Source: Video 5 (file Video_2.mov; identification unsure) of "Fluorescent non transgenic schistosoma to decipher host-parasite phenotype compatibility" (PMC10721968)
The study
The authors stain live larvae of the parasitic flatworm Schistosoma mansoni with fluorescent cell trackers and test whether the dyes can be used to follow the parasite in its freshwater snail host, Biomphalaria glabrata.

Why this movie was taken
To watch live labelled miracidia (the free-swimming ciliated larvae that seek a snail) in the presence of the host. Green is CMFDA, a dye that intracellular esterases convert to a fluorescent form retained in cells. No separate snail stain is mentioned for this movie. Single panel; the first and last frames differ in view and apparent magnification. No clock or scale bar is visible in those frames, and frame interval and scale are not stated for Video 5.

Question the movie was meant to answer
How do labelled live miracidia behave around the snail host?

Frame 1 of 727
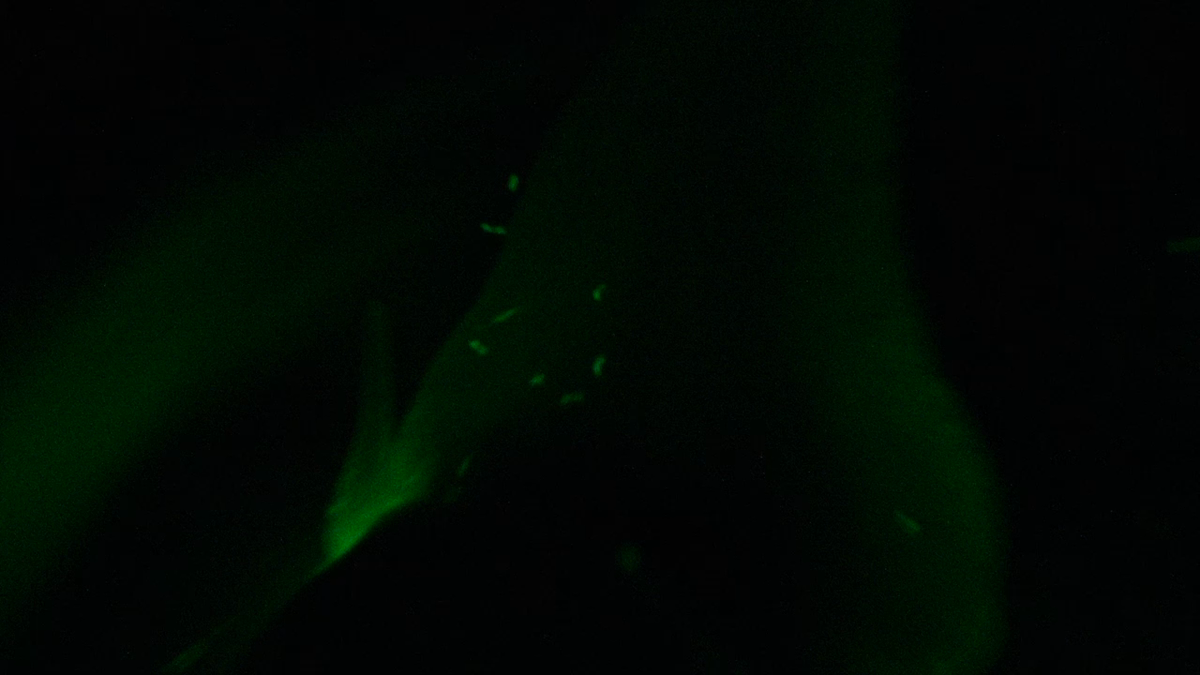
The system is a parasite meeting its host. Live *Schistosoma mansoni* miracidia share the water with what is most likely *Biomphalaria glabrata*. Each miracidium is a non-feeding larva driven by ciliated epidermal plates and living on stored glycogen, so it has only hours to find a snail. From other work, snail-released molecules make miracidia turn more often and stay nearby; the larva then attaches by its apical papilla, secretes gland products and bores through the epithelium, shedding its plates as it becomes a sporocyst. Esterases in the larval cells have converted CMFDA into a retained fluorescent product, so the label lets swimming, contact and possibly entry be followed.

At the start, roughly a dozen labelled larvae are visible, most of them grouped beside or over one tapering part of the snail, with a few elsewhere. That grouping fits attraction to the host, but one frame cannot separate it from chance, nor larvae touching the skin from larvae swimming above or below it. Some larvae look bent or doubled, perhaps from turning or from movement during exposure. The snail's faint glow is probably autofluorescence; the brighter junction by a slender projection, possibly a tentacle base, may be denser or folded tissue and does not show infection.

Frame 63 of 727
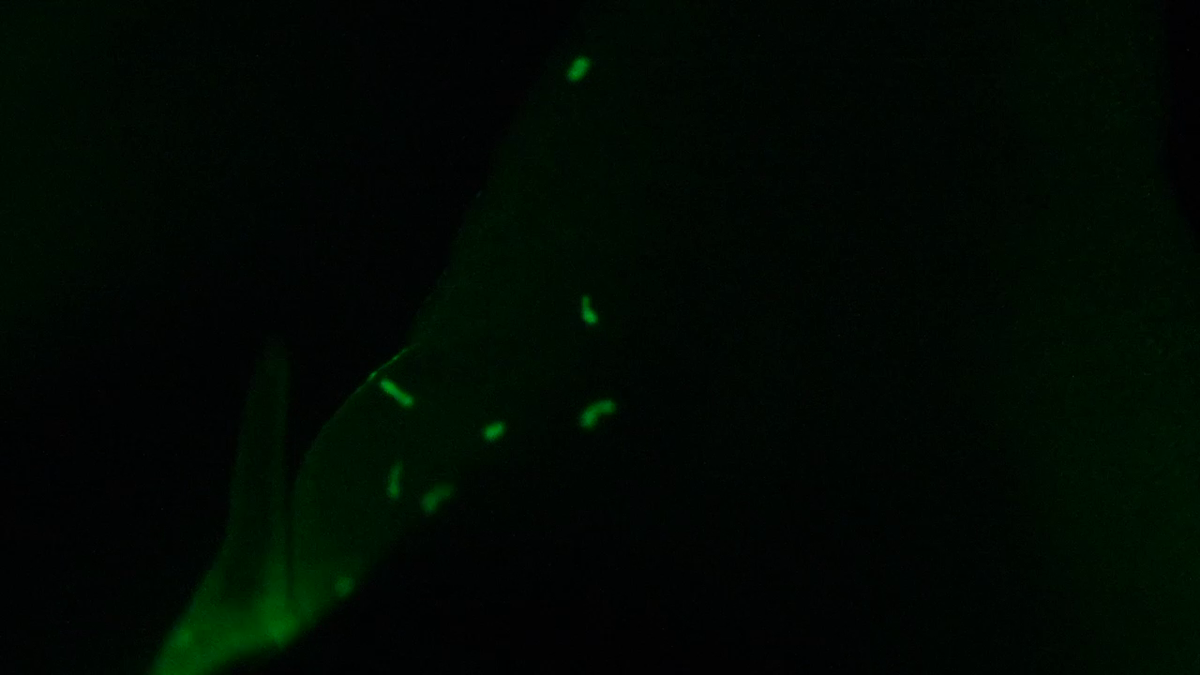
The labelled miracidia are staying with the snail rather than passing by, which strengthens the case for host attraction or attachment over chance overlap. After the view is magnified, three larvae on the tapering region hold almost the same arrangement while their bodies bend or pivot. Free ciliary swimming would probably scatter them, so they are probably held at the skin, probing it with the apical papilla. Others shift: one separates from its neighbour toward the tentacle-like projection, by creeping or because the snail's muscles stretch the skin beneath it. At the upper margin one larva remains while its companion moves off along the edge and out of view, so contact is not always lasting.

The sharper view also shows compact bright spots at the projection's base, at least one rod-like, so larvae may contribute to the glow I attributed to tissue alone. None is clearly seen sinking into the epithelium, so penetration remains unproven.

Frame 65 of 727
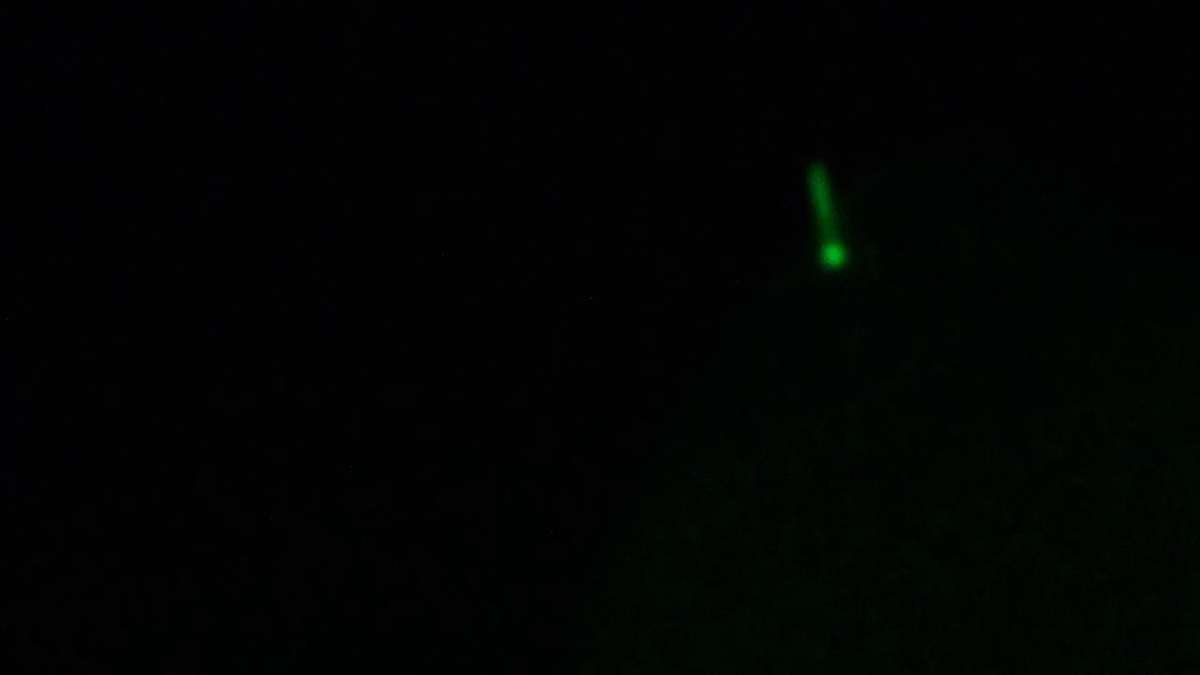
The movie has cut to another view, so the group of larvae did not swim off between these frames, and their fate cannot be followed from here. The subject is now a single CMFDA-labelled miracidium at or near the margin of very faint tissue, presumably the snail's.

This larva holds a slender shaft with a compact, brighter rounded end that seems to lie toward the tissue. Miracidia have circular and longitudinal muscles under the body wall, so one region can lengthen while another shortens and thickens. The shape could therefore be a larva pressing or anchoring one end against the host. The bright end could equally be a part tilted along the line of sight, which stacks more labelled cells in depth, or a bend.

The end cannot be identified as the apical papilla, and magnification may differ, so true stretching is unproven. Neither attachment nor entry is shown yet; whether the rounded end stays fixed while the shaft moves would test anchoring.

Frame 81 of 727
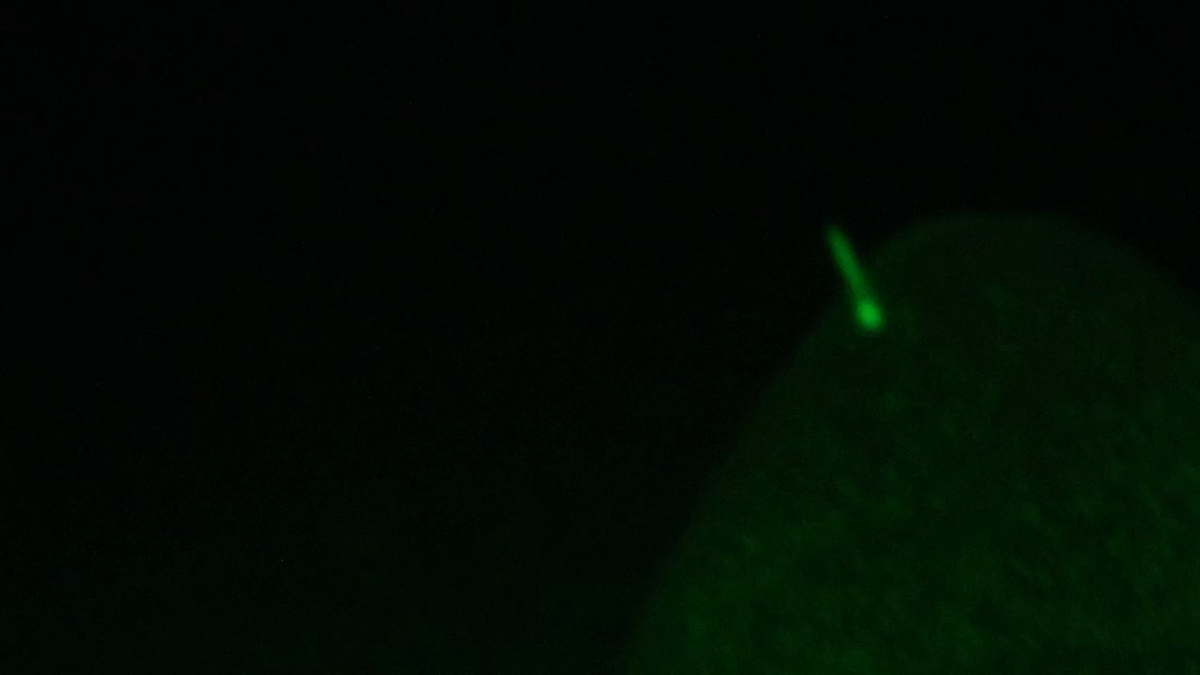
The miracidium is probably anchored to the snail by its rounded end, while the rest of its body stays free to swing. Both larva and host drift together, yet the rounded end keeps nearly the same place just inside the snail's margin. The slender shaft projects past that margin into the water and tilts about this end by roughly ten degrees or slightly more. The snail's outline turns little, so the larva's own muscles, its beating cilia or water flow probably drive the swing.

This favours anchoring over the chance tilt or bend I considered earlier. Miracidia are broader at the front, so the rounded end is plausibly the apical end, though the papilla is not resolved. The whole larva keeps its length within a few per cent, so it is not visibly boring in.

The snail's glow rises more than fourfold, in abrupt steps, while the larva's shaft brightens by only about a tenth. The larva is therefore not visibly losing dye to the host. A simple rise in exposure should also have brightened the shaft, so a recording fade-in after the cut is more likely.

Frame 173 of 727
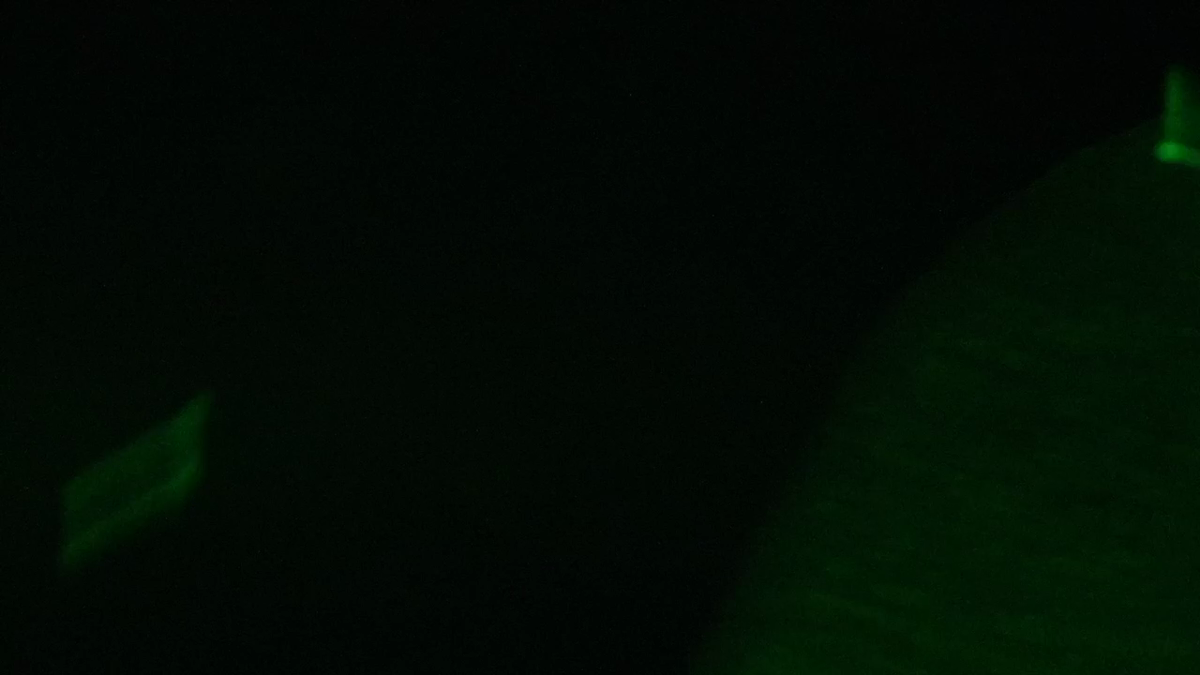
The miracidium is holding on to the snail through repeated movement, which strengthens the case for firm attachment. Host and larva sweep across the view together, in bursts fast enough to smear both (so the broadened shaft is motion blur, not flattening). Each time they slow, the rounded end is still just inside the snail's margin, at about the same depth. The shaft first leans farther over, then comes upright as the snail's outline appears to turn the same way, so part of its swing is probably passive. Suction or adhesive secretion at the apical end could give this grip, but neither is visible. A larva, probably the same one, reappears at the margin after briefly leaving view.

In sharp views the exposed part of the larva is at one point nearly a fifth shorter than at the start, then regains its length. The rounded end goes no deeper, so muscular shortening or tilt toward the viewer explains this better than boring, and entry remains unproven.

A second labelled object, probably another miracidium, appears away from the visible snail. Its smear runs in a different direction from the host's, so it moves independently. It seems to travel partly sideways, so water flow or an unseen moving part of the snail may carry it rather than ciliary swimming alone.

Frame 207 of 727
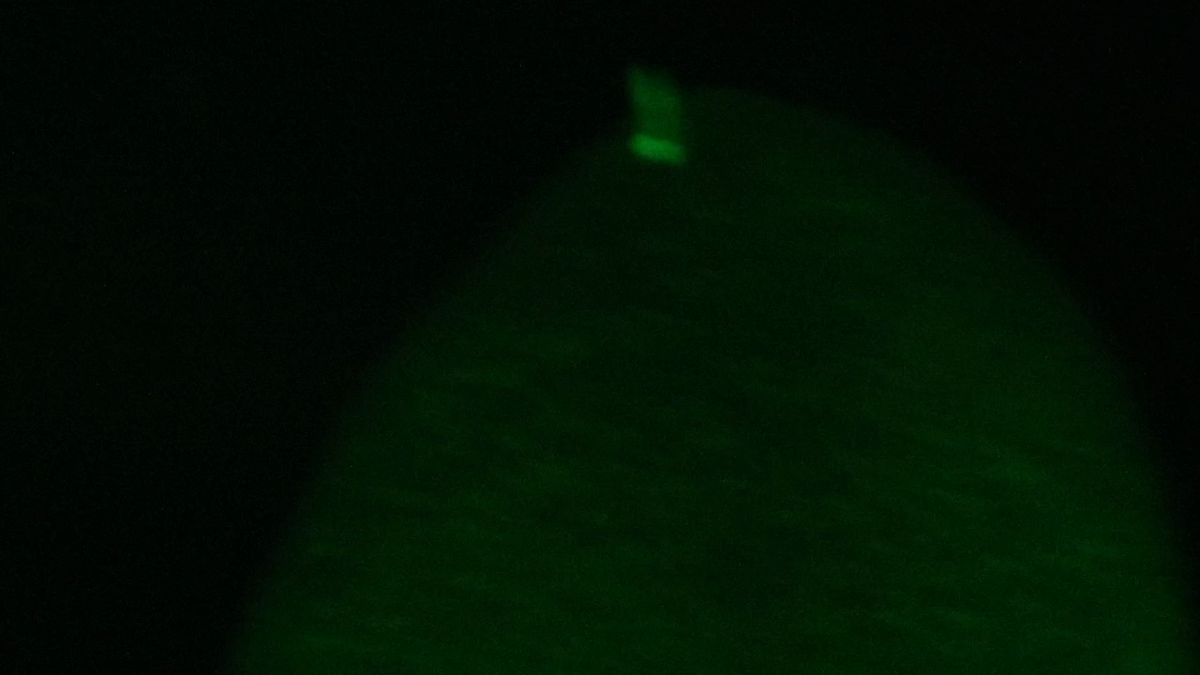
The miracidium stays attached while its host moves, and it is now riding almost passively. As the snail's part sweeps across the view, it proves to be a blunt, dome-ended lobe, with the larva just to one side of its tip. The larva keeps about the same distance from that tip. Its rounded end smears in the same direction as the tissue texture, as expected if the skin is carrying it. The free shaft smears along with the base, so little independent swinging is visible.

The lobe keeps its outline as it shifts, so local skin contraction is not evident; the snail may be swinging this part, or the view may be being moved to follow it.

The exposed shaft is about as long as before, so the larva is holding on without visibly entering. In other work, entry takes minutes, so this stretch may be too short to show it. The second labelled object keeps moving away from the lobe and leaves view, with no contact seen.

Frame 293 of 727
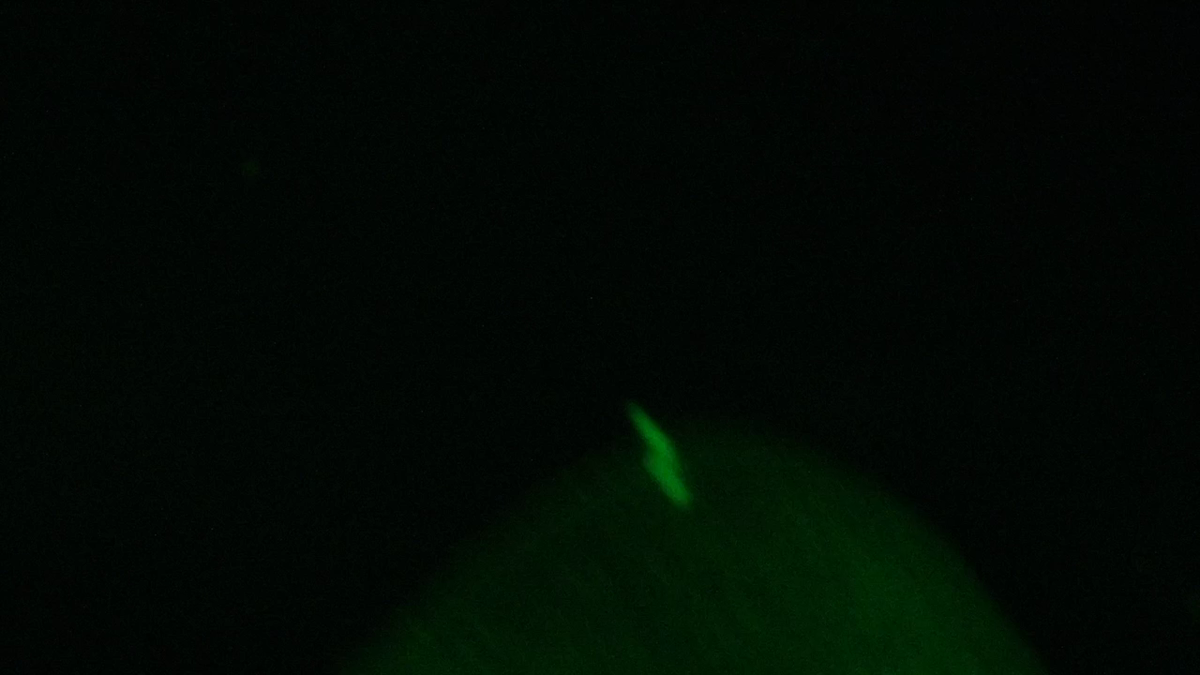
Two miracidia now show contrasting behaviour at the same host: one keeps its grip while another passes over or under the snail without settling. The free larva appears as a dim, blurred streak near the lobe's tip, crosses toward the opposite flank, then sharpens in open water beyond the margin and soon leaves view. It was therefore probably at another depth, and overlap with tissue alone does not mean contact.

The attached larva's rounded end stays just inside the margin beside the tip while the lobe travels out and back. Its shaft leans about 30 degrees farther from upright, yet the lobe's outline turns little. Riding almost passively thus describes only the earlier stretch: muscle bending, ciliary beating or water drag probably swings the free body about its anchor.

The larva's exposed part is also not constant. It is long while the lobe is slow, then about a third shorter in a later sharp view, with the rounded end no deeper. Body-wall contraction or a tilt out of the plane could shorten it, so this is not entry. Its final kinked shape is probably motion blur. If the larva has the usual miracidial length (about 150 µm), the lobe is over a millimetre wide, suggesting foot or head rather than tentacle.

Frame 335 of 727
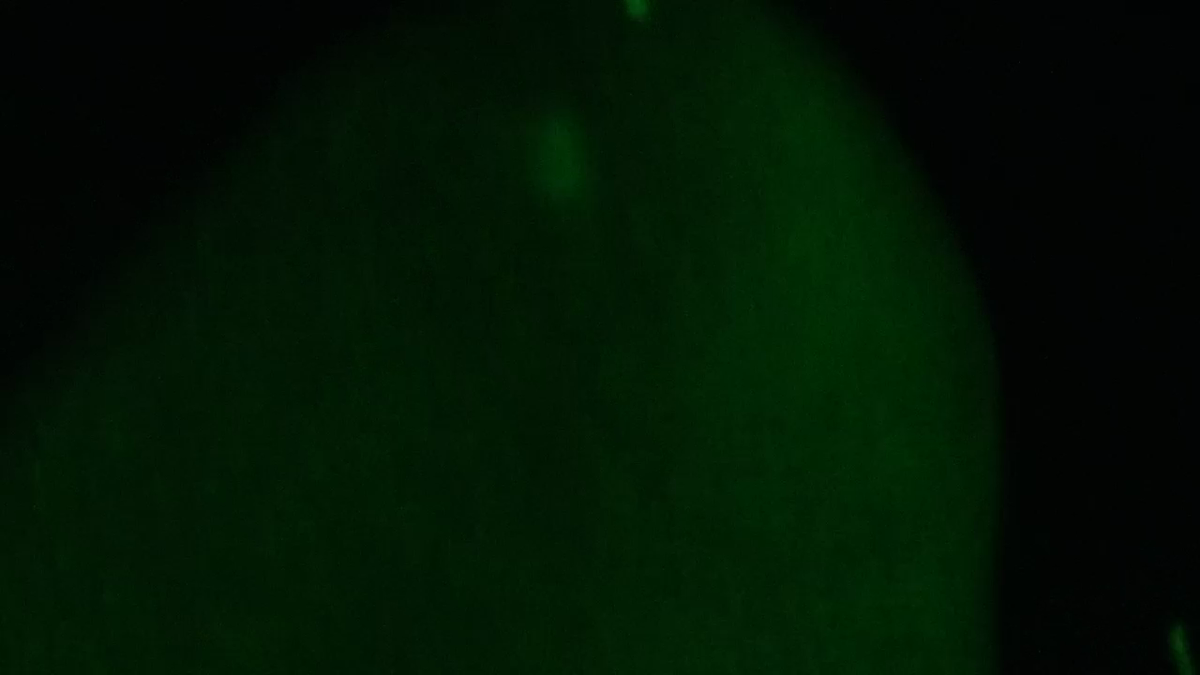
The attached miracidium keeps its grip while actively bending. Where the snail's margin is sharp, the larva's shaft is doubled, so it moved faster than its host. Later two shaft positions share one base, as expected if the free end swings about an anchored end, probably by its own muscles. The rounded end stays just inside the margin beside the tip and is last seen as the lobe carries it toward the edge of view. The shaft still projects by about as much as in the last sharp view, so the larva is not visibly entering.

A second, spindle-shaped larva arrives near it, then, probably the same one, crosses over or under the lobe, dimming and blurring as it goes. It covers much less distance in the later part, as a larva slowing to explore or moving in depth might. Loss of focus, not penetration, explains its fading. Another larva appears beyond the opposite flank.

The spindle looks nearly twice the attached larva's length at one point, but it is dimmer there and was much shorter just before, so movement along its own axis has probably stretched its image. The free larva seen sharply earlier was no longer than the attached one when extended, so the lobe's estimated width of over a millimetre still stands.

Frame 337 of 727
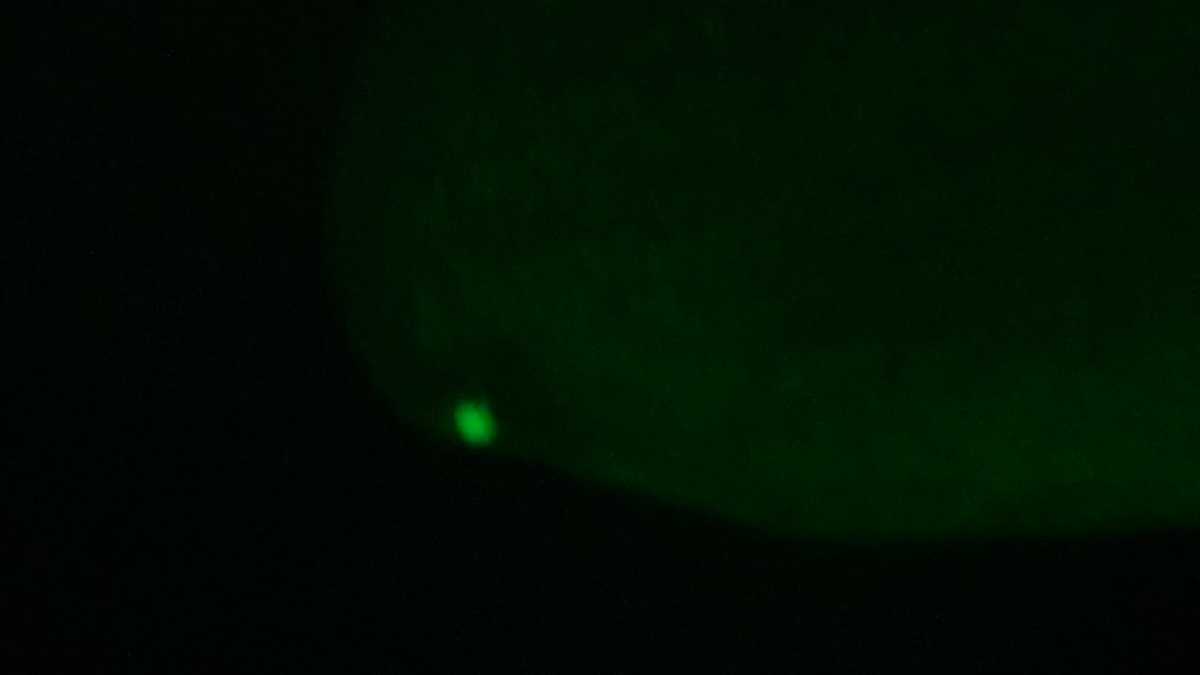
The movie has cut to another view, so the snail did not turn and the swinging larva did not round up between these frames. The subject is now one compact CMFDA-labelled miracidium at the edge of a blunt snail lobe. It may be the same animal or another, at an unknown later or earlier time.

This larva lies within the snail's outline, its outer side almost flush with the margin, and no shaft projects into the water. The snail's tissue is dimmer in an arch around it, reaching inward by more than the larva's own length. The authors' caption for what is evidently this movie mentions a lighter region around a parasite that has completely entered and suggests an immediate cellular reaction; this dim zone is probably that feature.

Compactness and the dim zone make this the best candidate for entry so far, but the entry itself is not shown. A contracted larva attached to the skin, or one seen end-on, could look similar, and the zone could be skin thinned, indented or displaced by the larva. Whether the larva stays fixed in the skin, or a free end swings out, should help separate these.

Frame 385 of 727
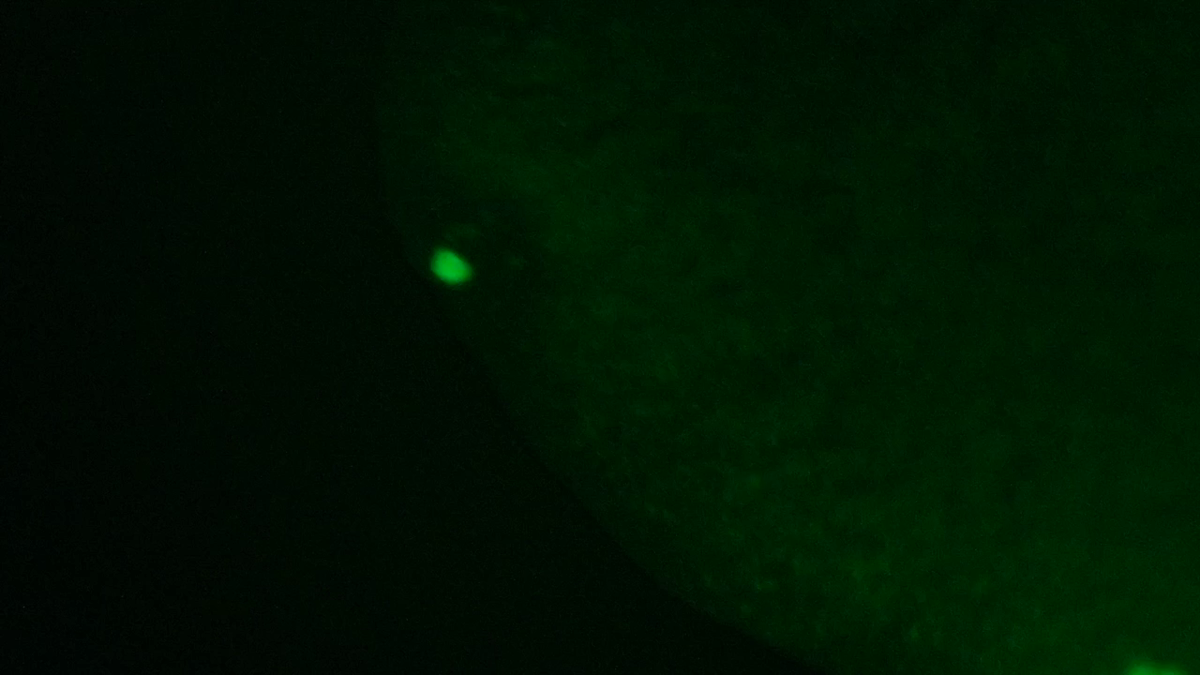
The compact miracidium is staying fixed in or on the snail's skin, which strengthens the case that it is firmly attached and perhaps embedded. As the lobe shifts and turns, this larva returns to the same depth, almost flush with the margin. Its rod-like shapes on the way are probably motion blur, since it is compact again once movement slows; no separate free end is seen swinging out.

The dim zone travels with the larva and arches round its inner side, so it belongs to this site rather than being a chance dark spot. A second labelled miracidium, farther along the margin, has no such zone: the tissue is brightest right beside it. The zone is therefore unlikely to be a camera halo around any bright larva. Local thinning or displacement of tissue, or a change in the skin caused by the parasite, could produce it. Histology in a related snail found no cellular infiltration at some sites even one hour after infection [PMC3458097], so a gathering of immune cells is not the only reading.

The second larva keeps nearly the same distance from the first while the line between them turns by about 20 degrees. Two free swimmers would hardly do that, so both are probably carried by the same skin. Its brief kink could be muscular bending or blur.

The first larva sinks no deeper. Faint specks just inside it could be shed ciliary plates, but tissue autofluorescence brought into focus is at least as likely.

